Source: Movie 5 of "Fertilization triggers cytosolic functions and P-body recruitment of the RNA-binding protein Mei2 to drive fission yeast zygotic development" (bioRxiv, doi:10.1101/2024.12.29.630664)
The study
The authors film living Schizosaccharomyces pombe during sexual reproduction, when P- and M-gametes fuse into zygotes. They test where in the cell the RNA-binding protein Mei2 and its inhibitory kinase Pat1 act, by adding nuclear localisation (NLS) or nuclear export (NES) signals to the endogenous proteins.

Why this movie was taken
To follow cells carrying these tags through mating on nitrogen-free medium. Each row is one strain, with brightfield at left. Panel A: Pat1-NLS-3sfGFP (top) or Pat1-NES-3sfGFP (bottom) in green, both with Mei2-NLS-3mCherry in magenta. Panel B: Mei2-3mCherry (magenta) with two NES (top), two NLS (middle) or one NES and one NLS (bottom); green is free cytosolic sfGFP made in P-cells, so its spread into a partner marks cell fusion. The nucleus is centrally positioned. Scale bars 2 µm. Each panel has its own clock (hr:min): both start at 00:00; in the last frame A reads 23:20 and B 16:50. Frames are about 10 min apart in A, judged from its clock.

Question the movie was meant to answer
Where are the tagged Pat1 and Mei2 proteins over time in each strain, and what becomes of the mating cells?

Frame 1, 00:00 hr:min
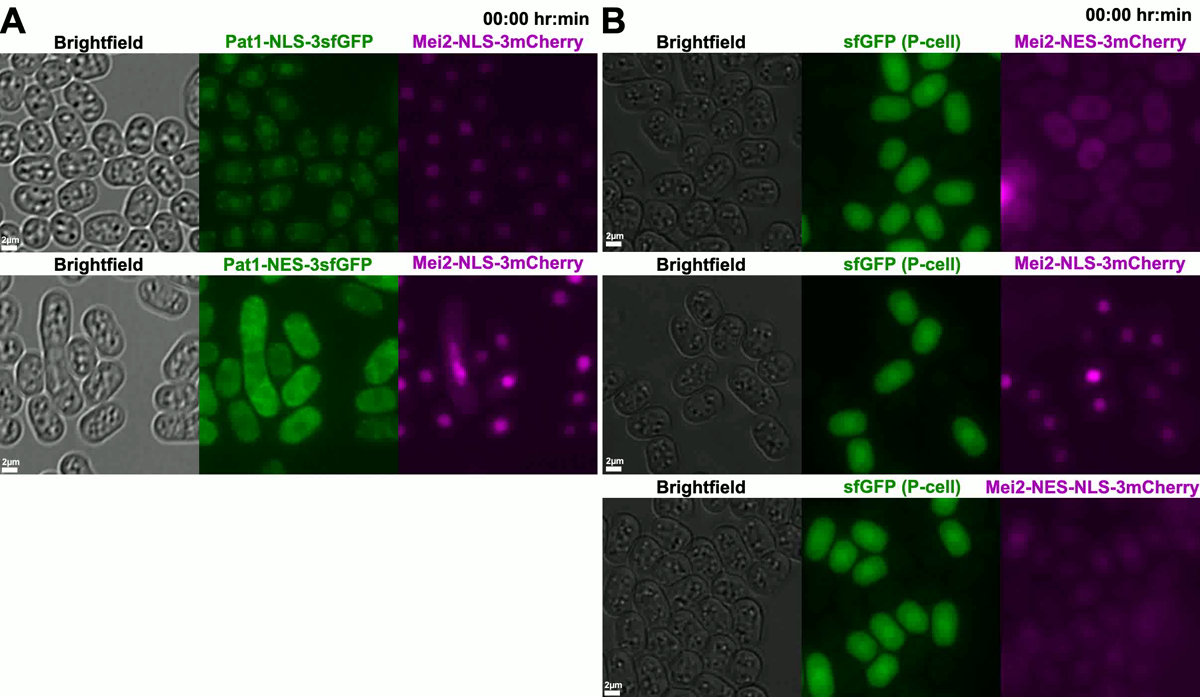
These are starved fission yeast gametes, P and M, that will pair, grow toward each other and fuse. Earlier work shows that Pat1 kinase phosphorylates and restrains Mei2, an RNA-binding protein, in haploid cells. Fusion brings P- and M-specific factors together to induce Mei3, which inhibits Pat1 and frees Mei2 to drive meiosis, while zygotes also block further mating (PMC7815208). The tags test which compartment each protein must occupy.

Most gametes are still separate, short and rounded, as expected in nitrogen-free medium. In panel B, sfGFP fills only some cells, so the P-cells shown have not visibly shared cytoplasm with their partners. Mei2-NLS is concentrated in one central nucleus per cell, at levels that vary between cells, whereas Mei2-NES is faint and spread through the cytoplasm. Mei2-NES-NLS is weak and mostly diffuse, but several cells are slightly brighter at the centre, so some of it probably sits in the nucleus. Pat1-NLS is only modestly enriched in nuclei over a strong cytosolic pool, about 1.7-fold; Pat1-NES fills the cytoplasm, separating the kinase from most of nuclear Mei2. Mei2-NLS looks brighter in that strain, possibly because it escapes Pat1-promoted turnover, although display scaling could contribute. One long cell there, with a stretched Mei2 signal, may be an earlier zygote or an abnormal cell; its origin is not visible.

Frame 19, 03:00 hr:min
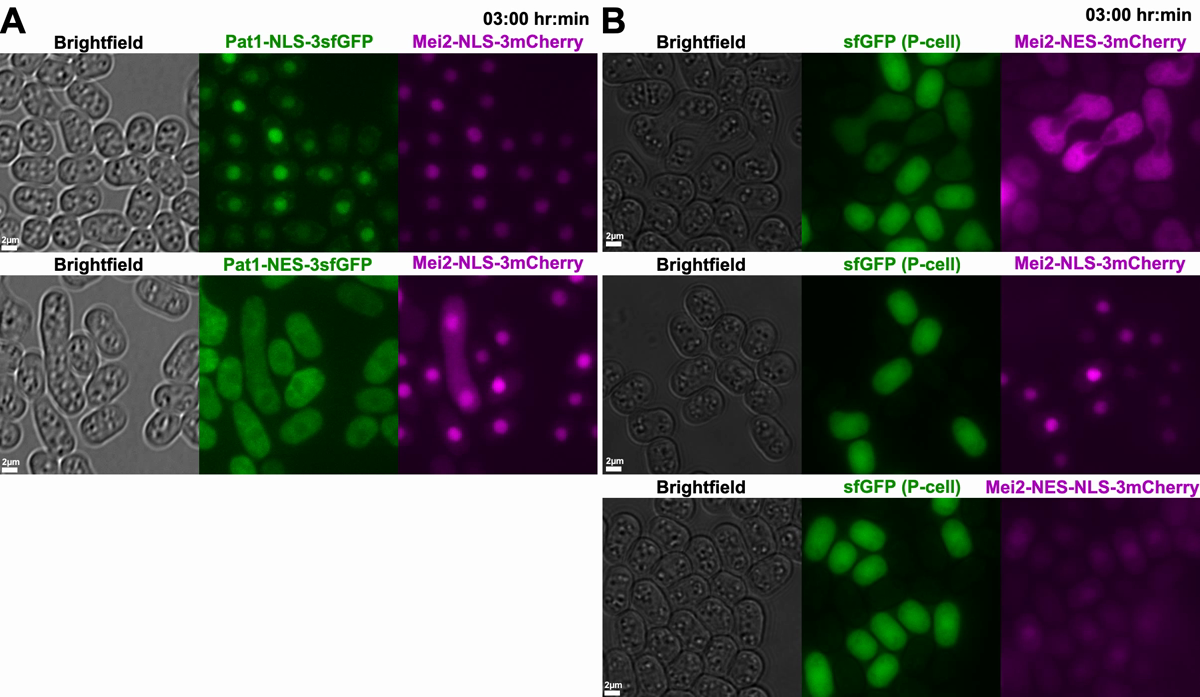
The long Pat1-NES cell is a zygote going through meiosis, which settles the earlier doubt about its origin. Its Mei2-NLS-marked nucleus stretches and shifts along the cell during the first hour, matching the horsetail movement that pairs homologous chromosomes in prophase. It becomes compact near mid-cell by about 01:20, while Mei2 rises in the cytoplasm, and separates into two nuclei toward opposite ends by 02:30, consistent with meiosis I. Cytoplasmic Pat1 and nuclear Mei2 therefore have not blocked this step.

Among Mei2-NES cells, fusion starts early: the first P-cell loses about a third of its sfGFP to its partner between 00:10 and 00:30, and two more pairs have fused by 02:10. Mei2-NES then rises strongly throughout the zygotes but stays out of the nuclei, probably reflecting post-fusion induction and release from Pat1.

Pat1-NLS gametes import more Pat1, their nuclear enrichment rising from about 1.7-fold to 2.8-fold, with little change in most nuclei in Mei2. No fusion is visible, so this precedes fertilisation; starvation or mating signals could drive it, and two neighbouring cells stand out by 03:00. P-cells in the Mei2-NLS and Mei2-NES-NLS rows still retain their sfGFP, so their zygotic outcome cannot yet be judged.

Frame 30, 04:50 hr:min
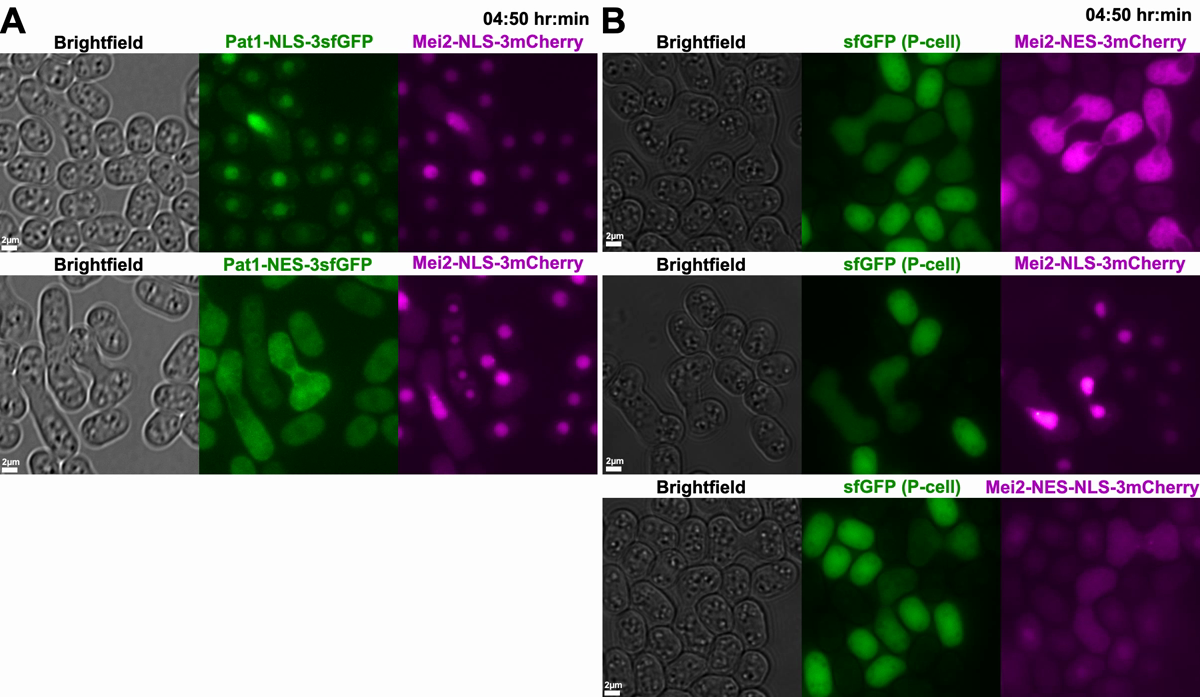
Zygotes in both rows with nuclear Mei2 and unrestricted or nuclear Pat1 now fuse their nuclei and appear to enter meiotic prophase. In panel B's Mei2-NLS row, sfGFP reaches a partner at 03:20. The two Mei2-marked nuclei then converge, join by 04:10, and the joined nucleus brightens, elongates and shifts, as in horsetail movement, while a fainter Mei2 pool appears in the zygote's cytoplasm. A second pair fuses its cytoplasm at 04:30, but its nuclei remain separate.

The Pat1-NLS strain does the same: the two nuclei richest in Pat1 belong to partners, which have mixed some Mei2 into their cytoplasm by 03:20, merge their nuclei by 04:00 and stretch the joined nucleus by 04:50.

The Pat1-NES zygote forms four small nuclei by 03:20, supporting meiosis II. Mei2-NLS empties from its two nuclei into the cytoplasm at 03:10, just before, matching the loss of the nuclear barrier known at anaphase II (PMC7712896). One neighbouring pair has joined its nuclei by 03:50 and stretches them; a second has fused, with its nuclei drawn together by 04:50.

Mei2-NES zygotes keep high cytoplasmic Mei2 but show no nuclear divisions. Mei2-NES-NLS pairs begin fusing after 04:00, and Mei2 rises diffusely, replacing the faint nuclear enrichment of the gametes.

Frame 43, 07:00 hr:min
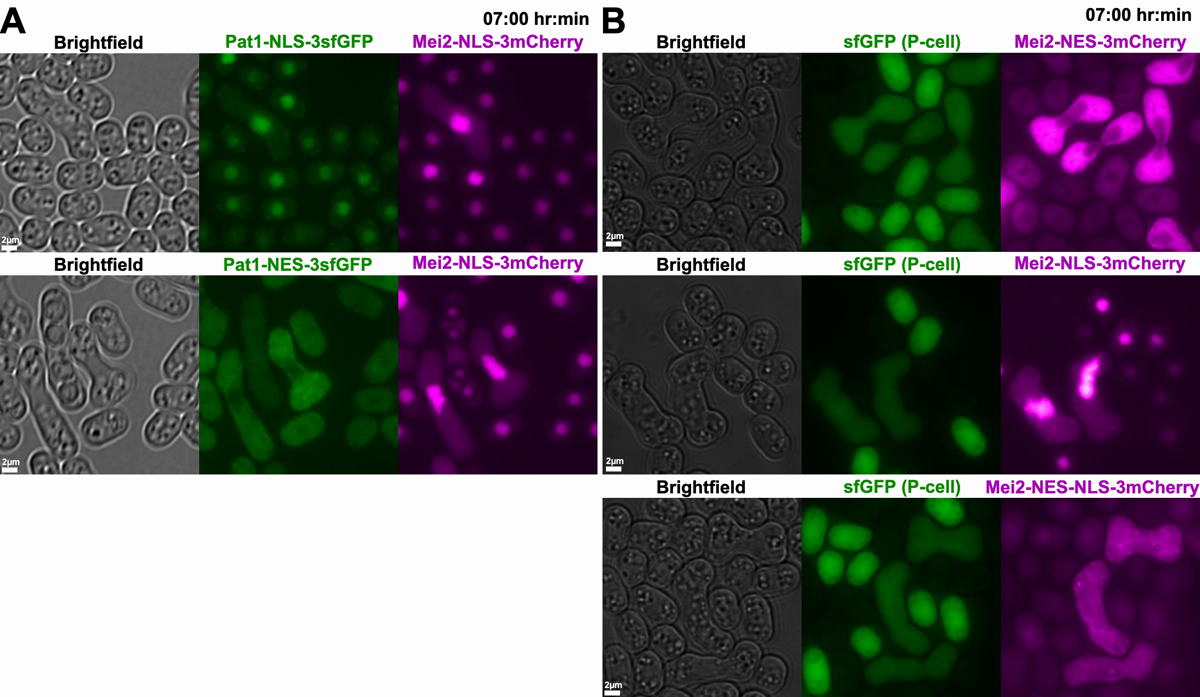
Zygotes with nuclear Mei2 remain in an active meiotic prophase. In panel B's Mei2-NLS row, the second pair completes nuclear fusion by 05:10, then both zygotic nuclei repeatedly stretch, bend and shift, supporting horsetail movement. Bright spots within them probably include the Mei2 dot, which in other work forms with meiRNA at the *sme2* locus and sequesters Mmi1, a factor that eliminates meiotic transcripts (PMC4077057).

The Pat1-NLS zygote's nucleus elongates again at 06:20, then becomes compact near mid-cell with stronger Mei2 by 07:00, perhaps leaving horsetail stage. In the Pat1-NES row, both neighbouring zygotes have one joined nucleus that changes shape, while the older zygote, past meiosis II, rounds up spore-like bodies: one is clear by 05:30 and four by 06:50.

Mei2-NES-NLS zygotes accumulate more diffuse Mei2 and acquire small puncta whose number and place change from frame to frame. Some may be Mei2 dots, but Mei2 also forms cytoplasmic foci in zygotes, so the puncta alone do not show nuclear entry. A third zygote is now evident.

Mei2-NES zygotes, fused hours earlier, still exclude Mei2 from their nuclei and show no horsetail stretching or division. Abundant cytoplasmic Mei2 therefore appears insufficient for the meiotic divisions.

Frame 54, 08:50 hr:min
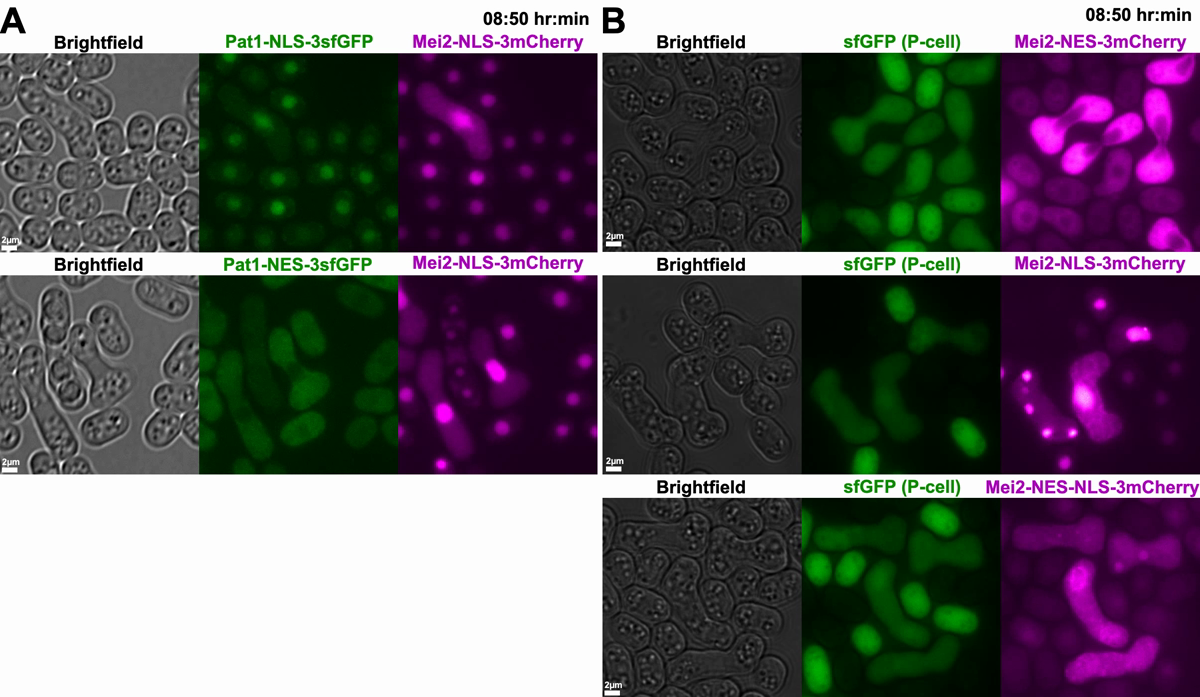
The first Mei2-NLS zygote completes both meiotic divisions, showing that nuclear Mei2 can support the full nuclear programme. Its compact nucleus separates into two at opposite ends between 07:40 and 08:00, consistent with meiosis I, and four small nuclei appear by 08:40, as expected after meiosis II. Mei2 then falls sharply in its cytoplasm, perhaps through reimport and turnover. The bent zygote stops its horsetail sweeps and its nucleus settles near mid-cell, so it is probably leaving prophase. A third pair shares sfGFP by 08:10 and joins its nuclei by 08:50.

Mei2-NES-NLS zygotes also begin dividing. Their nuclei now hold less Mei2 than the cytoplasm: the curved zygote has one such nucleus mid-cell until 08:00, then one near its end by 08:20, consistent with meiosis I. In the bow-tie zygote Mei2 evens out at 08:30, collects in two visible spots, probably daughter nuclei, and drops steeply by 08:50, suggesting meiosis II. Another pair fuses at 07:20 and loses its gametes' nuclear enrichment as Mei2 accumulates.

All three panel A zygotes in prophase keep one nucleus while Mei2 rises in the cytoplasm; nuclear Pat1 weakens in the Pat1-NLS zygote. Mei2-NES zygotes remain undivided, strengthening the case for arrest.

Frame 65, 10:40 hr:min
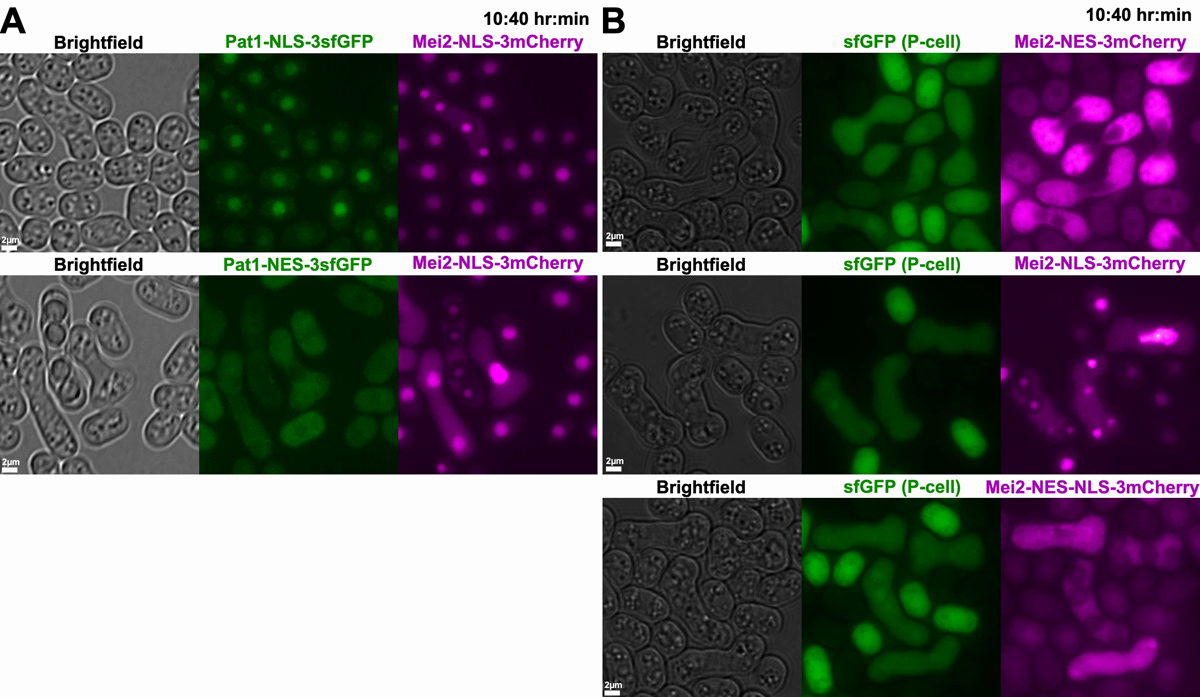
Zygotes with nuclear-targeted Mei2 move through both meiotic divisions, even when Pat1 is nuclear too. In panel B, the bent Mei2-NLS zygote's nucleus elongates at 09:10 and forms two poles by 09:30. Mei2 floods its cytoplasm at 10:00, then returns to small nuclei from 10:10 and falls by 10:40. Retained sfGFP argues against lysis, so the fall probably reflects Mei2 turnover. The third zygote's joined nucleus stretches and bends, supporting horsetail movement.

The Pat1-NLS zygote follows the same order: two nuclei by 09:10, diffuse Mei2 at 10:00, then four small nuclei by 10:10, with Pat1 re-entering them. Kinase and target therefore share a nucleus without blocking meiosis, presumably because Mei3 inhibits Pat1. A Pat1-NES zygote now has two separated nuclei, consistent with meiosis I, and the rounded bodies in the older one are probably spores, each holding one small nucleus.

The curved Mei2-NES-NLS zygote loses Mei2 between 08:50 and 09:20 as spots, probably nuclei, brighten briefly, and Mei2-poor round bodies fill it by 10:00, so it has probably finished meiosis and begun spores. The lower one shows a Mei2-poor nucleus at each end by 10:00. Two more Mei2-NES pairs share sfGFP by about 09:10 and raise cytoplasmic Mei2, with no nuclear divisions.

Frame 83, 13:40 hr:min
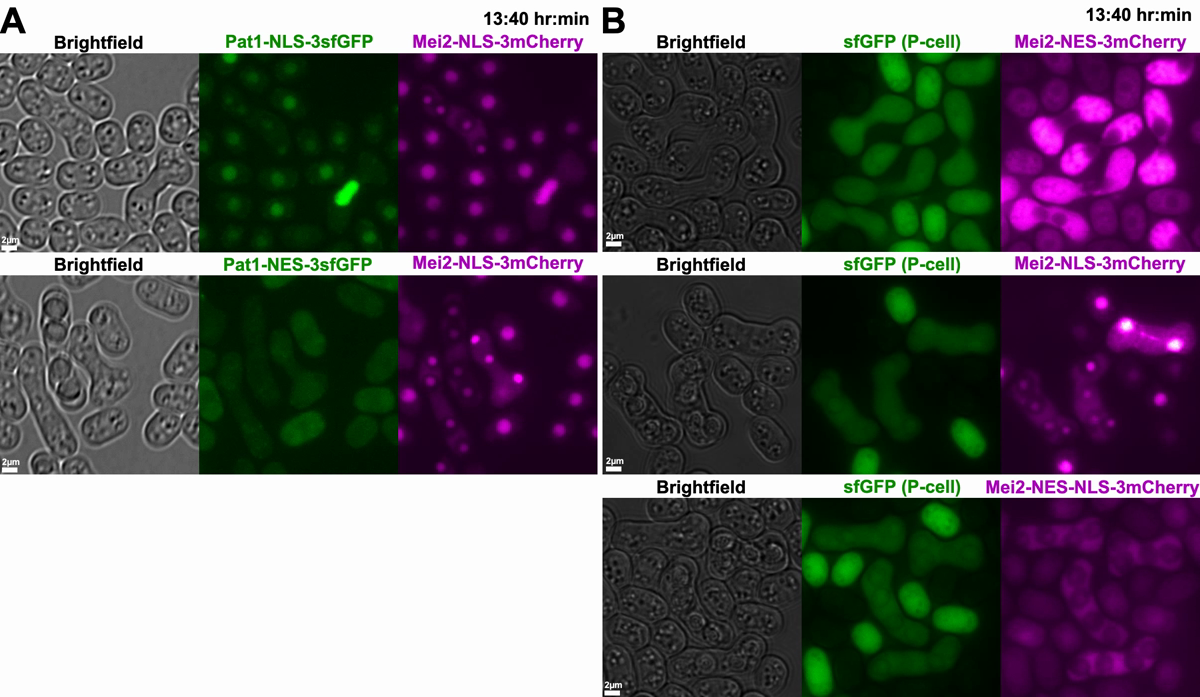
Zygotes with nuclear Mei2 keep completing meiosis. In panel B's third Mei2-NLS zygote, horsetail movement gives way to a compact nucleus near mid-cell by about 12:10 to 12:40, while cytoplasmic Mei2 rises. By 13:40 two bright nuclei lie at opposite ends, still joined by a thin Mei2-marked bridge. This is anaphase I, with the nuclear envelope probably drawn out around the elongating spindle. Both older zygotes, past meiosis II, now contain rounded bodies, probably spores.

In the Pat1-NES row, the last prophase zygote separates two nuclei by 12:10 and shows several small ones by 13:40, consistent with meiosis II; its neighbour forms four small nuclei by 11:20 and loses cytoplasmic Mei2. A new Pat1-NLS pair strongly accumulates nuclear Pat1, draws its nuclei together by 13:10 and fuses them by 13:40.

The Mei2-NES-NLS programme is now clear. In one zygote Mei2 falls between 10:30 and 11:10. In another, a Mei2-poor nucleus lies near each end at 11:50, Mei2 evens out at 12:10, and four spots, probably four daughter nuclei, hold it at 12:30 as the cytoplasm clears. Rounded, Mei2-poor bodies follow in earlier zygotes, supporting both divisions and sporulation. Mei2-NES zygotes, by contrast, retain abundant cytoplasmic Mei2 and show no clear division or sporulation.

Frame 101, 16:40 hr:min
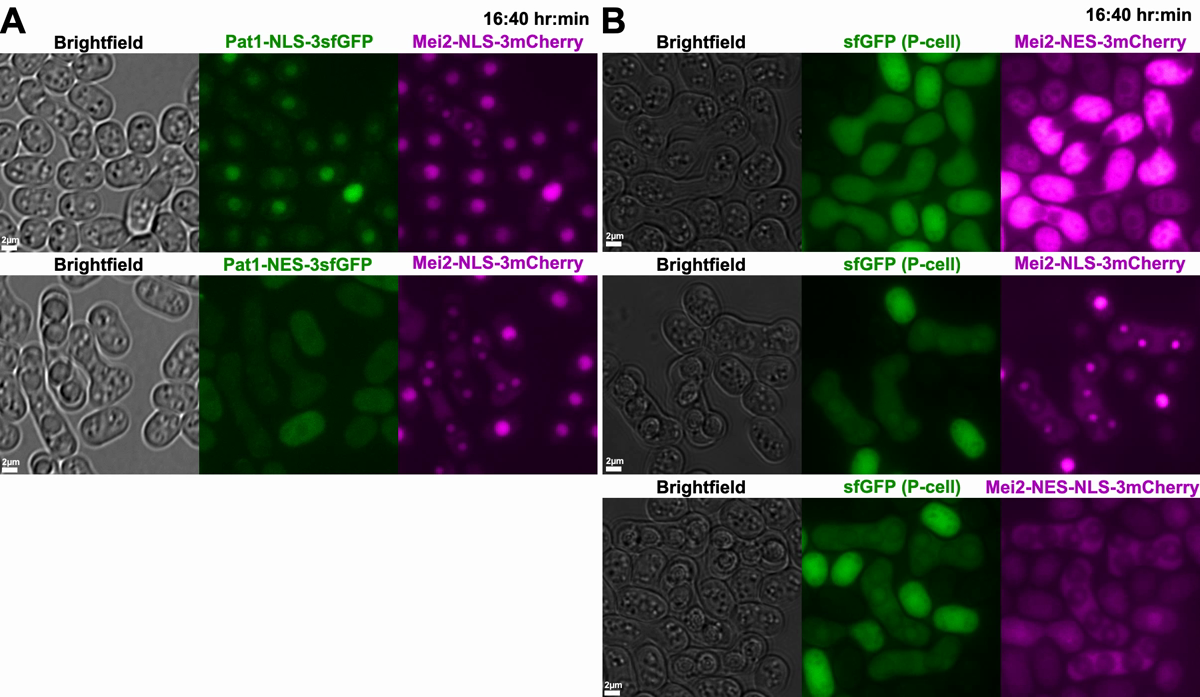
The third Mei2-NLS zygote completes meiosis II, so all three zygotes followed in this row have now gone through both divisions. Mei2 leaves the two separated nuclei and floods the cytoplasm at 14:20, then concentrates in four small nuclei by 14:30. This fits the nuclear leakage and reimport inferred earlier around anaphase II. The cytoplasmic pool halves by 15:00, probably through turnover as well as reimport, and the nuclei spread along the cell. In the older zygotes, most rounded bodies now enclose one small Mei2-marked nucleus, as expected of spores.

The last Pat1-NES zygote likewise clears cytoplasmic Mei2 and settles with several small nuclei, while the one before it shows rounded bodies by 15:40. Rounded bodies also appear in the first Pat1-NLS zygote from about 14:30. The new Pat1-NLS zygote keeps one nucleus that shortens and changes shape, consistent with prophase; its Pat1 dims, but the cell also tilts out of focus.

Mei2-NES zygotes remain filled with Mei2. One grows brighter, with two adjacent Mei2-free areas near its neck that may be unfused nuclei, yet none divides or forms visible spores. Mei2-NES-NLS zygotes develop clearer spore-like bodies, and a new pair shares sfGFP by 16:30 as Mei2 rises in it.

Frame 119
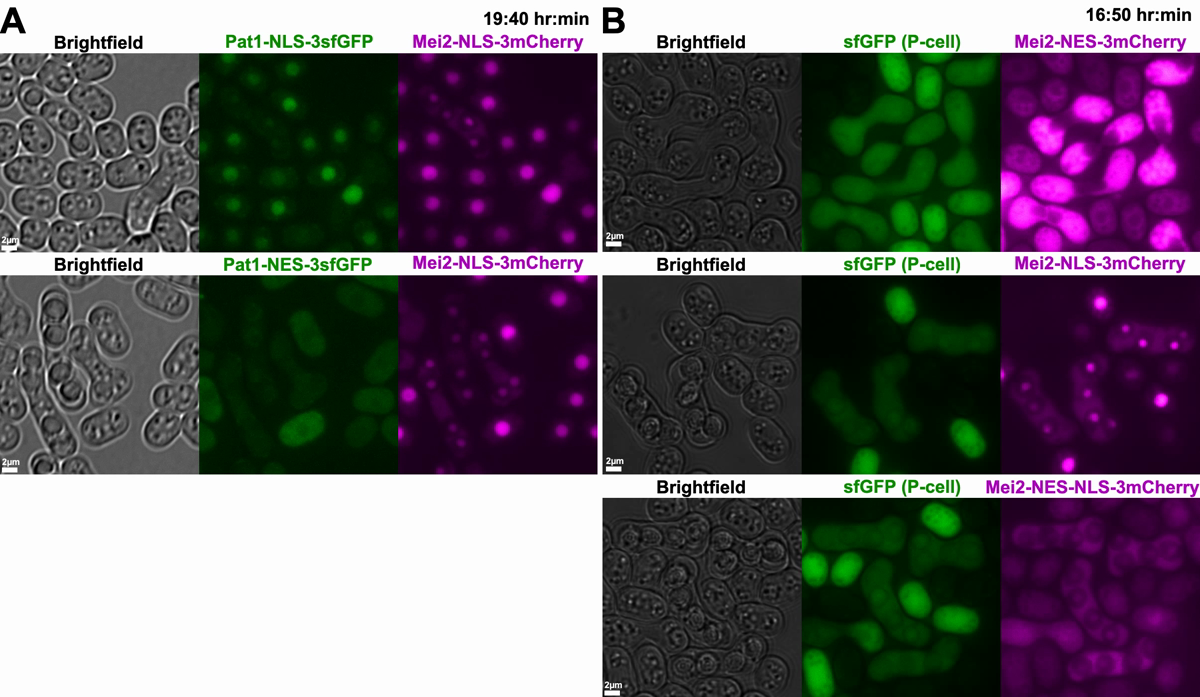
Meiosis in panel A is largely finished, and the system is now settling into its end states. Panel B ended at 16:50, so its unchanged cells afterwards say nothing about arrest. Its final comparison stands: Mei2-NLS zygotes completed both divisions, while Mei2-NES zygotes kept abundant cytoplasmic Mei2 without visible division or sporulation.

The older Pat1-NES zygotes keep distinct rounded bodies and small Mei2-marked nuclei, with little cytoplasmic Mei2 and faint Pat1. This supports stable spore formation, probably with continuing wall maturation that brightfield cannot resolve. Neighbouring unmated cells keep a single Mei2-rich nucleus, so nuclear Mei2 alone has not visibly launched meiosis in them, even with Pat1 directed out of the nucleus.

The late Pat1-NLS zygote still shows one compact nucleus rich in Mei2 and gradually dimming Pat1, about six hours after nuclear fusion. The first took about five hours to reach two nuclei, so this one is probably in prolonged prophase, although its tilt could hide changes in nuclear shape.

